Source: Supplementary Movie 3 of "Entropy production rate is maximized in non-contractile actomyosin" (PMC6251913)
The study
The authors crowd stabilised, fluorescent actin filaments (about 2 µM, roughly 10 µm long) onto a phospholipid bilayer with 0.25% methylcellulose, forming a thin sheet with local domains of aligned filaments. They then add purified myosin, which assembles into thick filaments, and measure how the network responds. No cells are present.

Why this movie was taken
It follows one network over a long time at a low myosin density. Left: fluorescent F-actin (greyscale). Middle: blank white in the first frame, later a greyscale fluorescence image, unlabelled but presumably labelled myosin. Right: heat map of the local nematic order parameter q, calculated from the actin image (0, blue = neighbouring regions not aligned; 1, red = perfectly aligned). The myosin isoform and the exact moment of addition are not stated for this movie. Confocal; the printed clock runs 00:00 to 51:00, apparently min:s, so about 20 s per frame. Scale bar 10 µm.

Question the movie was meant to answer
How do the arrangement, alignment and motion of the actin network behave over time with myosin at low density?

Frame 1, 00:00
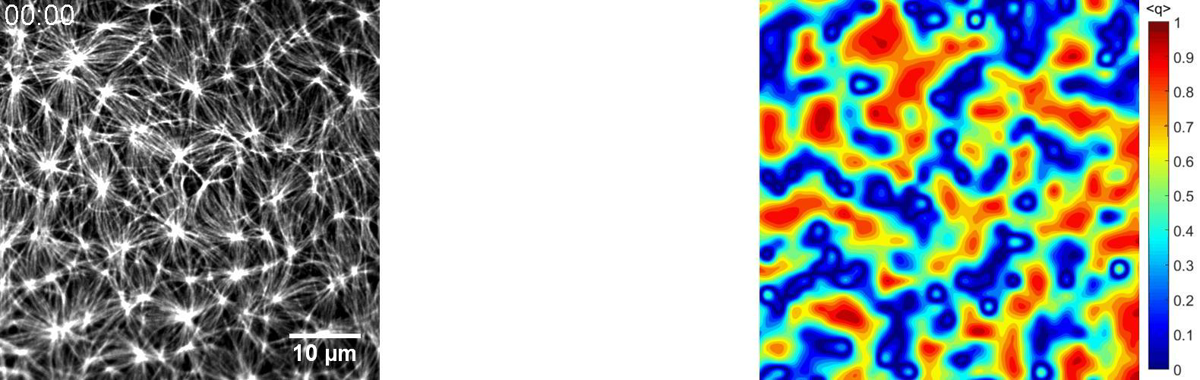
This is a stripped-down actomyosin cortex: stabilised filaments, which should neither grow nor shrink appreciably, pressed by methylcellulose onto a bilayer so that they slide in a thin, nearly two-dimensional sheet. Crowding favours side-by-side packing. Myosin thick filaments, with heads at both ends, walk toward actin barbed ends when ATP is present; by pulling on several filaments at once they can slide, bend, sort or gather them. The experiment asks whether sparse motors merely stir this sheet or reorganise it over tens of minutes.

The network is already far from a uniform aligned sheet. Actin is concentrated in about a hundred dense foci, several micrometres apart, with filaments or thin bundles fanning out and bridging to neighbouring foci. The order map agrees: patches of high q, where neighbouring filaments run parallel, are only a few micrometres wide and are broken up by low-q zones where orientations diverge or cross.

The foci look like the asters motors can build by drawing barbed ends together, but motors are probably not needed here: in another movie of this study, which shows only actin being crowded onto the bilayer, similar foci with splayed filaments appear as the sheet assembles. The presumed myosin panel is almost entirely saturated white, so labelled protein may already be in solution but none can be seen on the sheet. Filament polarity is not visible, and a single frame cannot show whether the foci are stable.

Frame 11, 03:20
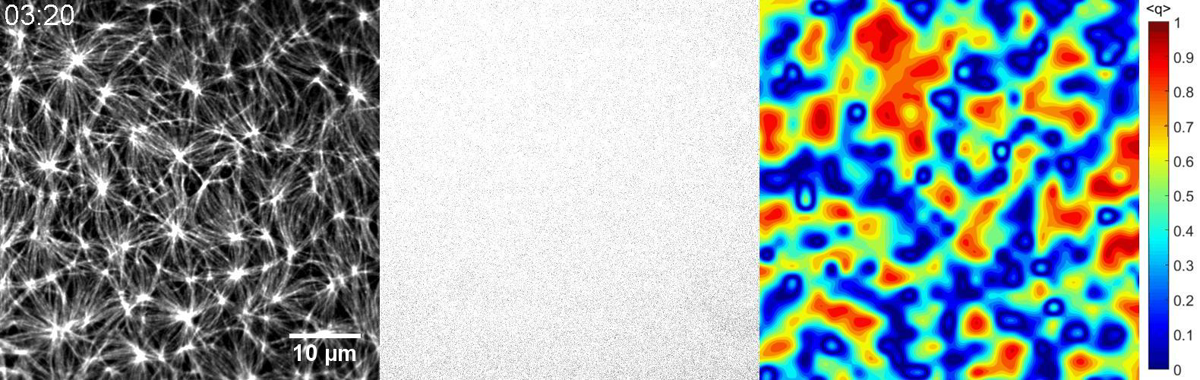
The actin network holds its architecture: over these three minutes the foci stay in place and the same filament bundles still bridge neighbouring asters, with no merging, dispersal or sheet-wide flow. So the network is not contracting measurably. Either few motors are engaged, or their pulls are balanced by the surrounding entangled, bundled filaments; actin alone cannot separate these.

Alignment between the foci is less steady. A few high-q domains persist, but smaller patches appear, vanish and return between frames while the foci stay fixed. Filaments probably bend and shift slightly, thermally or with weak motor activity, and image noise also contributes where orientations cross, so I read no net gain or loss of order.

The presumed myosin channel comes down from saturation to an almost uniform grain, the dimmer lower right corner first. Its signal is therefore fading rather than inverted: a bright pool of soluble label, probably myosin dimers, is being diluted, bound elsewhere or bleached. Any thick filaments on the sheet would still be hidden by this glare.

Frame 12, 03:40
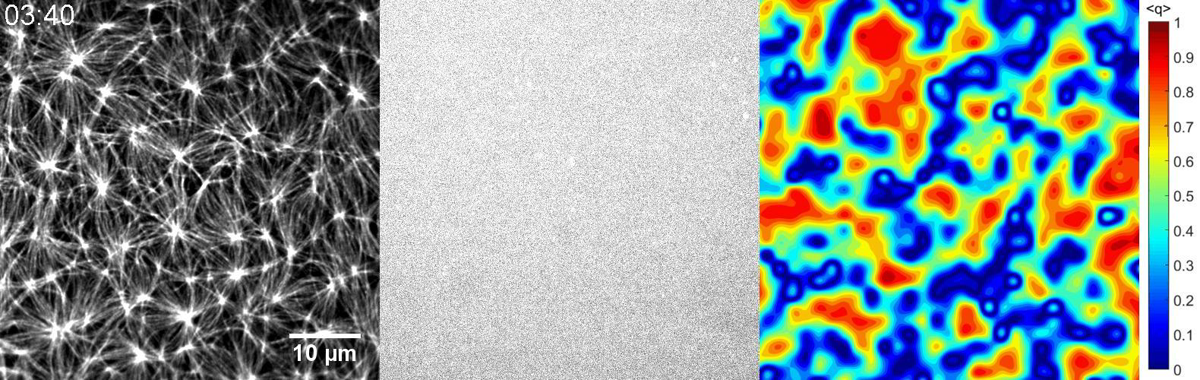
Myosin assemblies are becoming visible on the sheet, while the actin network has not responded. In the presumed myosin channel the uniform haze dims by about a tenth within 20 s, and a few faint specks stand out brighter than their surroundings. Soluble myosin dimers would give such a haze, and assembly into thick filaments would deplete it while creating bright puncta. However, the haze is still near saturation, which would clip any bright spot, so these assemblies may have been bound already and only now be uncovered. Mixing after addition or bleaching would lower the haze too, and the specks are too few and faint to be sure they are thick filaments.

The actin asters and the bundles bridging them keep their positions, so any motors on the sheet are not yet moving it detectably. Small high-q patches reshuffle around the persistent domains much as before, so I read no change in alignment.

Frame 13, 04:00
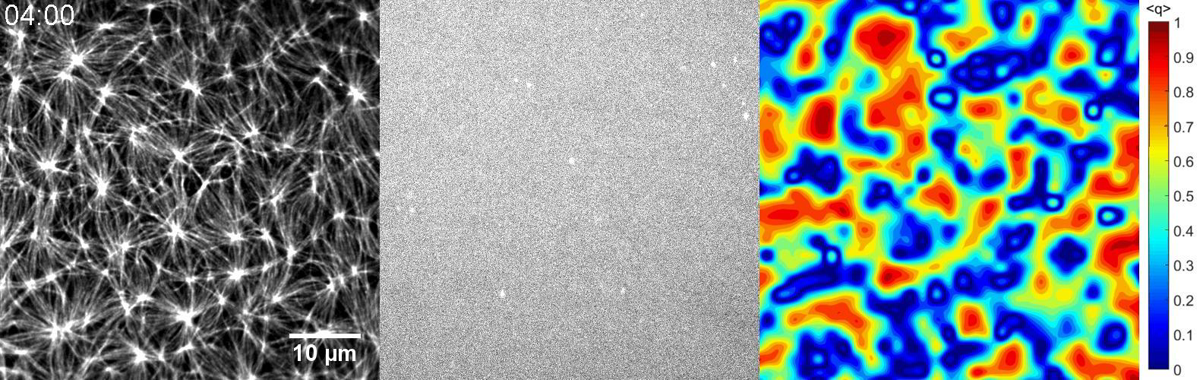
Myosin now sits in discrete assemblies, probably thick filaments or small clusters of them, scattered so thinly that most actin asters have none nearby. In the presumed myosin channel the haze keeps dimming and about ten puncta stand out across the roughly 50 µm field. Several, including one near the centre, were already faintly present 20 s ago in the same places, so they are probably held on the actin or the membrane rather than diffusing freely. This strengthens the assembly reading, but part of their emergence may simply be unmasking as the saturated background falls, so I cannot time their formation. The puncta do not obviously gather at the aster centres.

The actin asters and their bridging bundles remain in place, so these few motors are not yet pulling detectably on the network. The largest high-q domains persist while smaller ones reshuffle as before, with no clear trend in alignment.

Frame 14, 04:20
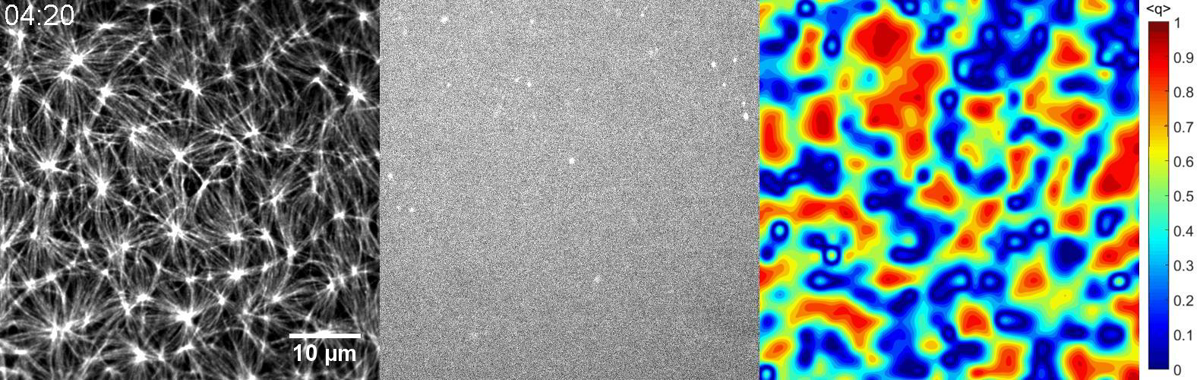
Myosin assemblies are still accumulating at the sheet, and they now appear to differ in how firmly they are held. The presumed myosin channel shows more puncta as the haze dims a little further, with most of the new ones in the upper part of the field. The central punctum and several pairs keep their places, as expected for thick filaments bound to actin through many heads, or stuck to the membrane. Others are not fixed: two in the lower half are gone, and one appears about 4 µm from where one of them was. That could be one assembly moving at roughly 0.2 µm/s, which is plausible for a motor, but unbinding and a fresh landing fit equally well at 20 s sampling. So "probably held" applies to only some puncta.

The actin asters and bridging bundles do not shift detectably, even near the persistent puncta, so binding has not yet produced visible remodelling. High-q patches reshuffle within their earlier range.

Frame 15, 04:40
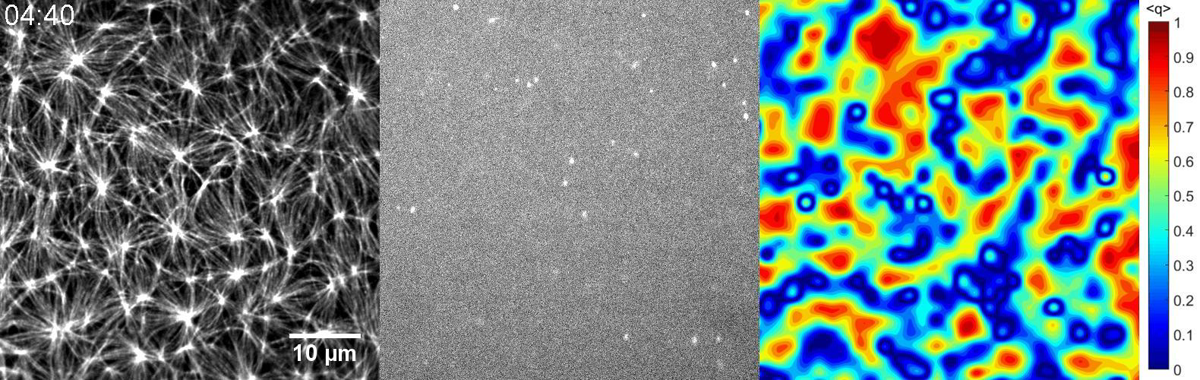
Myosin keeps loading onto the sheet as two populations: a stable set and a set that turns over within one 20 s frame. In the presumed myosin channel, the central punctum, the left-hand pair, a pair in the upper left and the group near the upper right edge all keep their places. These are probably thick filaments held by many heads, or stuck to the membrane. Other puncta are newly present around the centre and in the lower right, while a few seen at 04:20 are gone.

The punctum I offered as a possible walker at about 0.2 µm/s has vanished. The nearest new ones lie roughly 9 µm away, too far for that speed, so brief landing and detachment is now the likelier reading.

The actin asters and bridges still do not shift, even beside the stable puncta, so binding alone is not producing visible remodelling. The largest aligned domain persists. Smaller high-q patches split and rejoin while the actin looks unchanged, so I read no trend in alignment.

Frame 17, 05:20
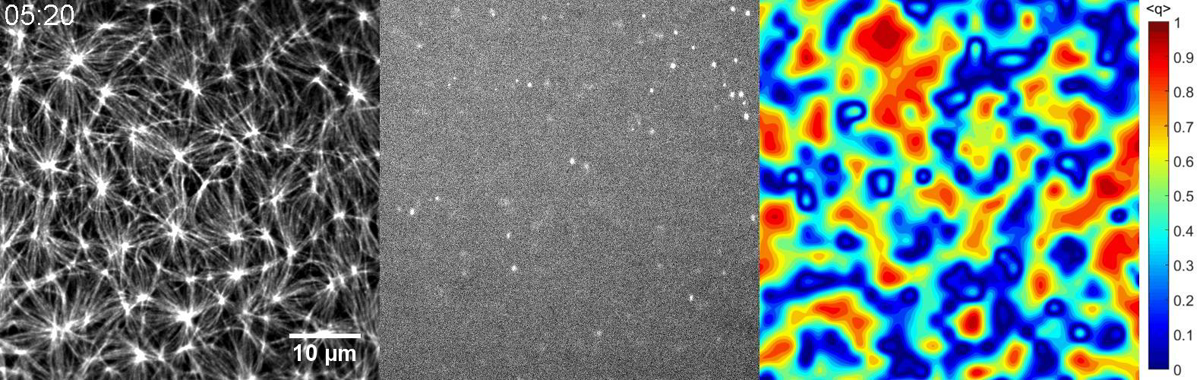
Myosin keeps exchanging with the sheet, and its binding now looks like a range of lifetimes rather than the two sets I described. In the presumed myosin channel, the central punctum, the left-hand pair, the upper-left pair and several near the upper right edge stay put through the interval. Others hold for about 20 s and then leave, including one near the bottom that was already bound at 04:40, and many appear in only one frame. Such a spread could arise if assemblies differ in size or in how many heads reach actin, though membrane sticking could also explain the longest stays.

New puncta add to the upper-right group, so loading is locally uneven. Faint blurred spots are also visible as the haze dims, probably assemblies above the focal plane or diffusing during exposure: a pool still able to land.

The actin asters and bridges do not move detectably. The largest aligned domain briefly weakens and recovers, so I read no trend in order.

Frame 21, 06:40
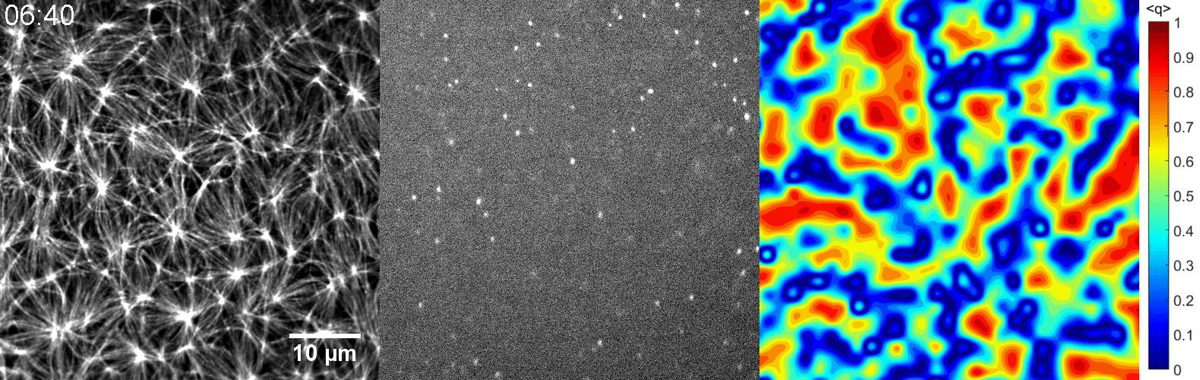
Myosin occupancy of the sheet is rising through turnover: landings outnumber departures, and it is mainly the brighter assemblies that stay. The presumed myosin channel shows clearly more puncta than at 05:20, and which of the fainter sites are occupied changes from frame to frame. Loading has spread from the upper-right group across the upper half and to the left of centre, while the lower part stays sparser. Uneven illumination may exaggerate that difference, since the haze is also darker there.

The central punctum has now held its place since about 04:00, so it is tightly bound to actin or stuck to the membrane. Of the left-hand pair, the brighter member leaves after 06:00, while its dimmer partner about 2 µm away remains. Two neighbouring assemblies can therefore differ greatly in how long they are held.

The actin asters and bridges stay put, so the added myosin is still not producing visible contraction. High-q patches mostly weaken and recover at the same sites, consistent with fluctuation around a fixed architecture rather than realignment.

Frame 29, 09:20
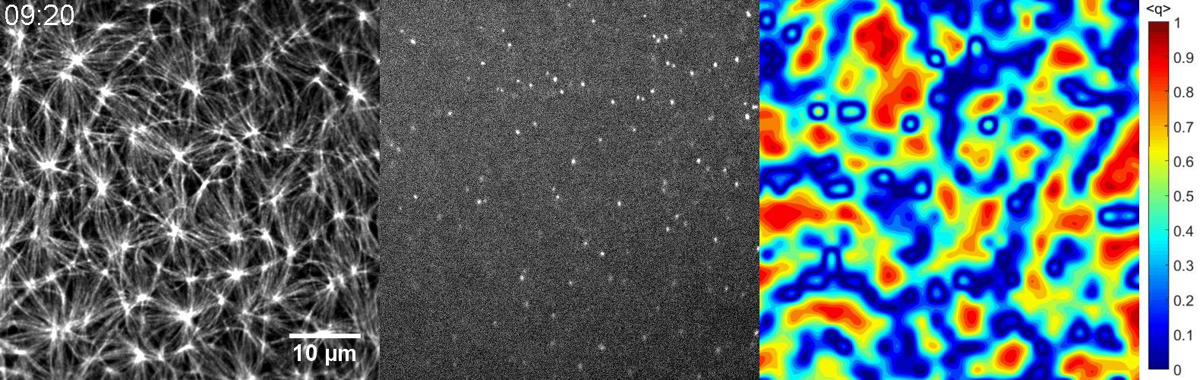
Myosin keeps accumulating on the sheet, slowly and through continuous exchange, and the actin network still does not yield. Presumed myosin puncta increase by about a third between 06:40 and 09:20, with only small frame-to-frame dips, although the density is still only about 0.03 per µm². The upper half holds rather more of them than the lower, as before.

The central punctum has held its place for over five minutes. A thick filament walking freely with ATP should have travelled many micrometres in that time, so this one is probably stuck to the membrane, or stalled. It lies within about 2 µm of an aster core, where converging filaments could trap a motor, but one example cannot show that, and puncta in general lie only slightly, if at all, more often on dense actin than chance would give.

The asters and bridges keep their positions even where puncta cluster, probably because brief, scattered pulls dissipate in the bundled network. High-q patches in the right half join and separate again, while the largest domains persist, so order shows no trend.

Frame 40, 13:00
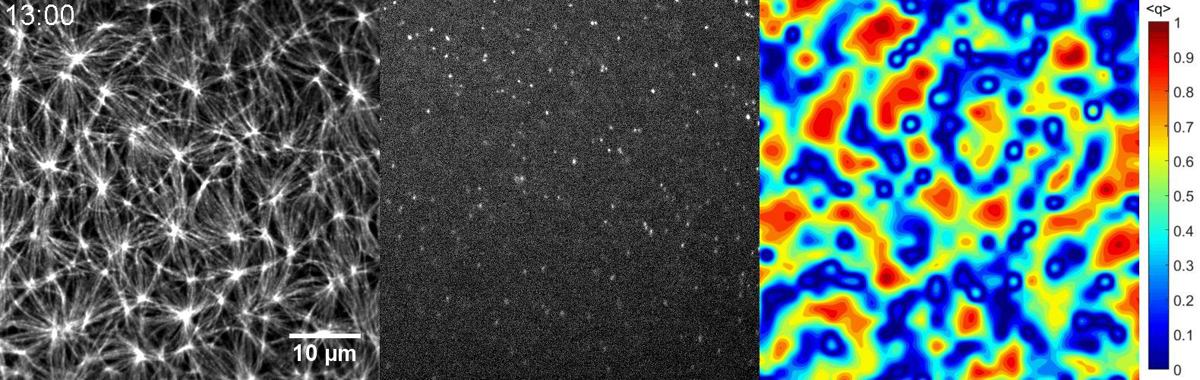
Myosin keeps loading the sheet, but not enough to remodel it: through 13:00 the actin asters and their bridges hold the same positions, neither drawing together nor dispersing. Bound puncta rise by roughly another third as the soluble haze loses about a third of its signal, which fits soluble myosin assembling onto actin, although bleaching and mixing could also dim the haze.

The central punctum is still at its site about nine minutes after I first followed it, and several other bright ones in the left and upper parts have also held their sites since about 04:00. That favours stalled or membrane-stuck filaments over free walking. Faint puncta mostly change within a frame or two. The upper half still holds more puncta than the lower.

Aligned domains split and rejoin as before, including a broad one just above and left of centre that dips around 12:00 and recovers. With no matching actin rearrangement, this is fluctuation around a fixed architecture, not motor-driven ordering.

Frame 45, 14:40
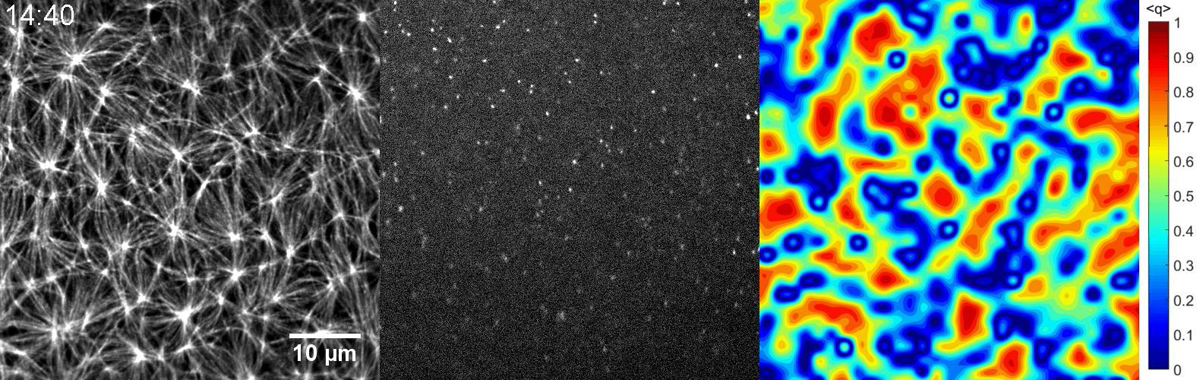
Myosin is still too sparse, or too poorly engaged, to remodel the sheet: through 14:40 the actin asters and the bundles joining them neither gather, slide nor break to any visible extent.

The presumed myosin shows a clear pattern of lifetimes. Several of the brighter puncta in the upper half, the central one and one near the right edge occupy the same sites at 13:00 and 14:40, while fainter puncta come and go. Over the minutes so far about half of the bright puncta are still present after two minutes, against under a fifth of the faintest. Bigger assemblies with more heads on actin would be both brighter and longer-lived, but membrane sticking fits too, and faint puncta are more easily lost in noise.

Local order fluctuates reversibly. An aligned patch below and right of centre weakens around 14:00 and is strong again by 14:40, with no matching actin rearrangement. That favours small filament fluctuations or measurement noise over motor-driven realignment. The domain near the centre remains well aligned, without clear further growth.

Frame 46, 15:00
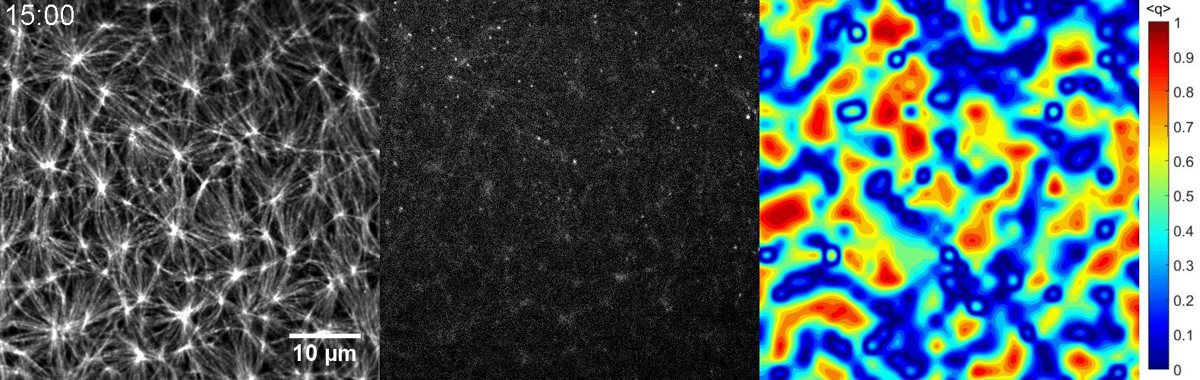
The presumed myosin signal changes pattern abruptly, but probably because of the recording rather than the motors: a faint, diffuse component now marks the actin architecture. Within 20 s the haze loses about 40% of its signal, many puncta fade or disappear, and soft patches appear at sites matching several aster cores, including those left of centre and in the lower half, with faint rays around an upper-left aster. Small myosin assemblies collecting where filaments converge would look like this. However, the actin signal also dims by several per cent in the same frame, and so sudden a change across the whole field fits a change of acquisition or focus that exposes actin bleed-through. One frame does not establish recruitment. Some bright puncta, including the central one, persist.

The asters and their bridges stay in place, so no redistribution of motors has produced visible contraction. Small aligned domains reshuffle, while the large lower-left domain persists. With no matching actin movement, I still read fluctuation, not loss of order.

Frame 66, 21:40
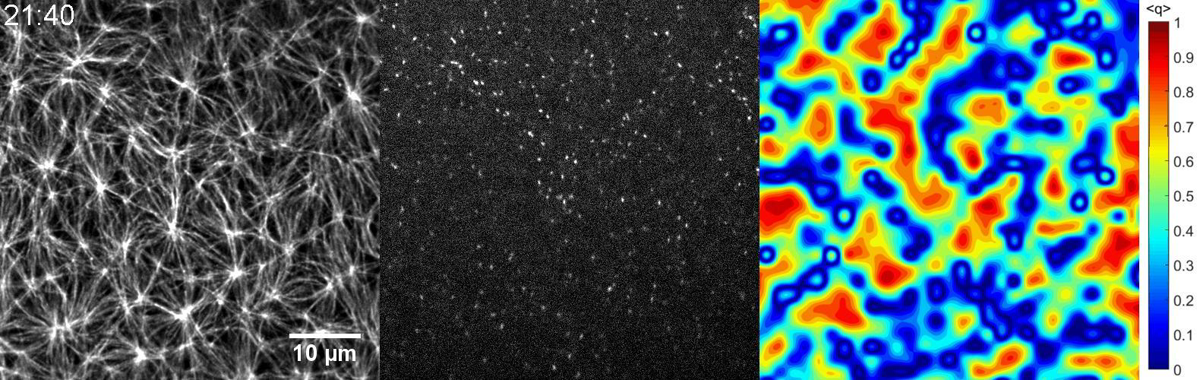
Myosin is accumulating on the sheet in larger or more numerous assemblies, and the actin network has begun to yield. Presumed myosin puncta nearly double between 16:00 and 21:40, most of them in the upper half and just left of centre. Some line up along filaments leaving the upper-left aster, and others gather over the bundle joining two asters near the centre. That bundle becomes denser and more distinct over the same minutes. Motors could be drawing neighbouring filaments together there, or simply binding where filaments are already dense.

The yielding is slow but not confined to one spot. Actin that had been still to within about 0.01 µm/min now shifts at roughly 0.05 µm/min in both halves, with the upper half only slightly ahead. The asters themselves close up by only about 1% in area, so this is creep and rearrangement within the sheet, not collapse. Nearby asters in the upper half also look somewhat more diffuse.

The diffuse, aster-like signal at 15:00 has gone by the next frame, so it was probably an acquisition effect, not lasting recruitment. Alignment still fluctuates: a large left-hand domain breaks up at 20:40 and returns by 21:40.

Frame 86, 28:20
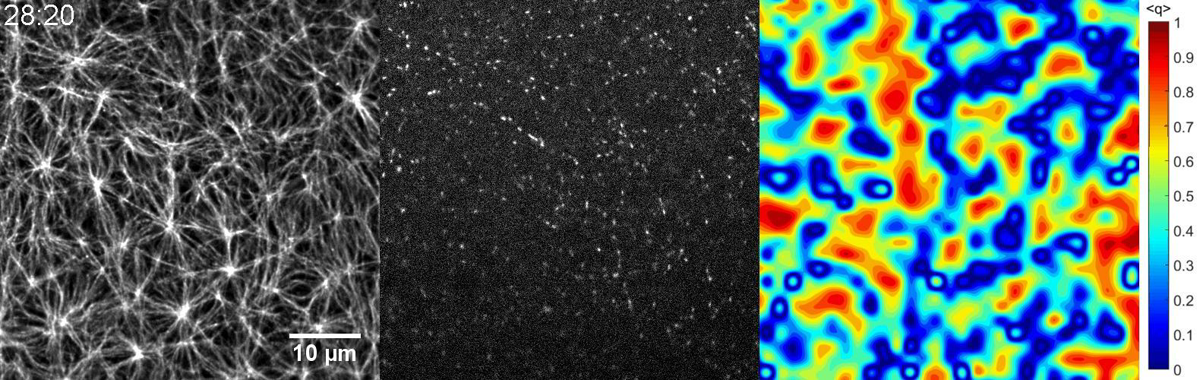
Myosin now moves along the actin, and the sheet is remodelling faster. From about 24:00 the presumed myosin puncta line up into a chain running from an upper-left aster toward the upper end of the central bundle. The chain then shortens: puncta near its two ends creep inward in continuous tracks, at a few tenths of a micrometre per minute, so the ends come from about 13 µm apart near 25:00 to about 10 µm by 28:20. Repeated landing on dense actin would not make such tracks. Motors are therefore probably walking along this bundle, or being carried as it shortens locally. Away from such rows, puncta do not favour dense actin.

The group over the central bundle thins meanwhile, while faint puncta spread into the lower half. That bundle does not shorten. Across the field actin now shifts by roughly 0.1 µm/min and about a quarter of the original foci are no longer at their sites, so the remodelling is widespread. The surviving asters draw together by about 2% in area, a slight compaction far from collapse.

Alignment near the chain strengthens at 24:00–25:00, fragments by 26:00, then partly returns. This brief gain could reflect motors pulling filaments into register, but it does not persist.

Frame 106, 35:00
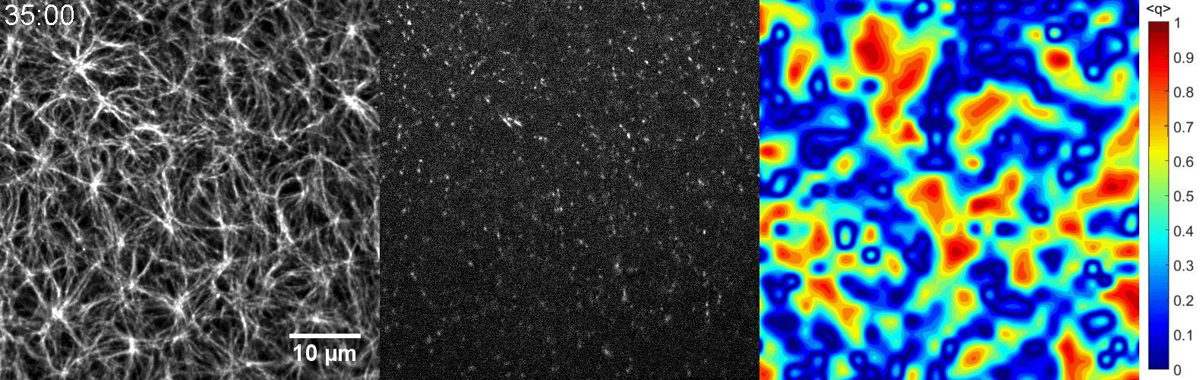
The sheet is being remodelled throughout, with one clear site of local contraction. The myosin row below the upper-left asters closes up: puncta from both ends keep converging, at roughly 0.3–0.6 µm/min, until by 35:00 the row has shrunk from about 10 µm to a cluster 2–3 µm long. The aster at its upper-left end keeps its place along this line while puncta leave its vicinity for the middle; actin at the far end moves inward by 2–3 µm. Motors gathering filaments from two sides would do this. The bundle thickens around 30:40–31:40, then frays.

Elsewhere asters are displaced or unpicked. Between 28:20 and 35:00 most of the original foci leave their sites, slightly earlier in the upper half, and curved, tangled bundles take their place, while several lower-left asters and the strong upper-left one persist. Dense spots remain about as numerous, but many are now bundle crossings rather than radial asters. Asters that survive draw together by about 5% in area, so the sheet compacts slowly. Uneven motor pulling could buckle filaments and unpick weak cores; gradual slackening alone would not explain the converging myosin.

Alignment now begins a real decline: mean q, steady near 0.4 until about 28:00, is about 0.35 by 35:00, falling first in the upper half, where puncta are densest.

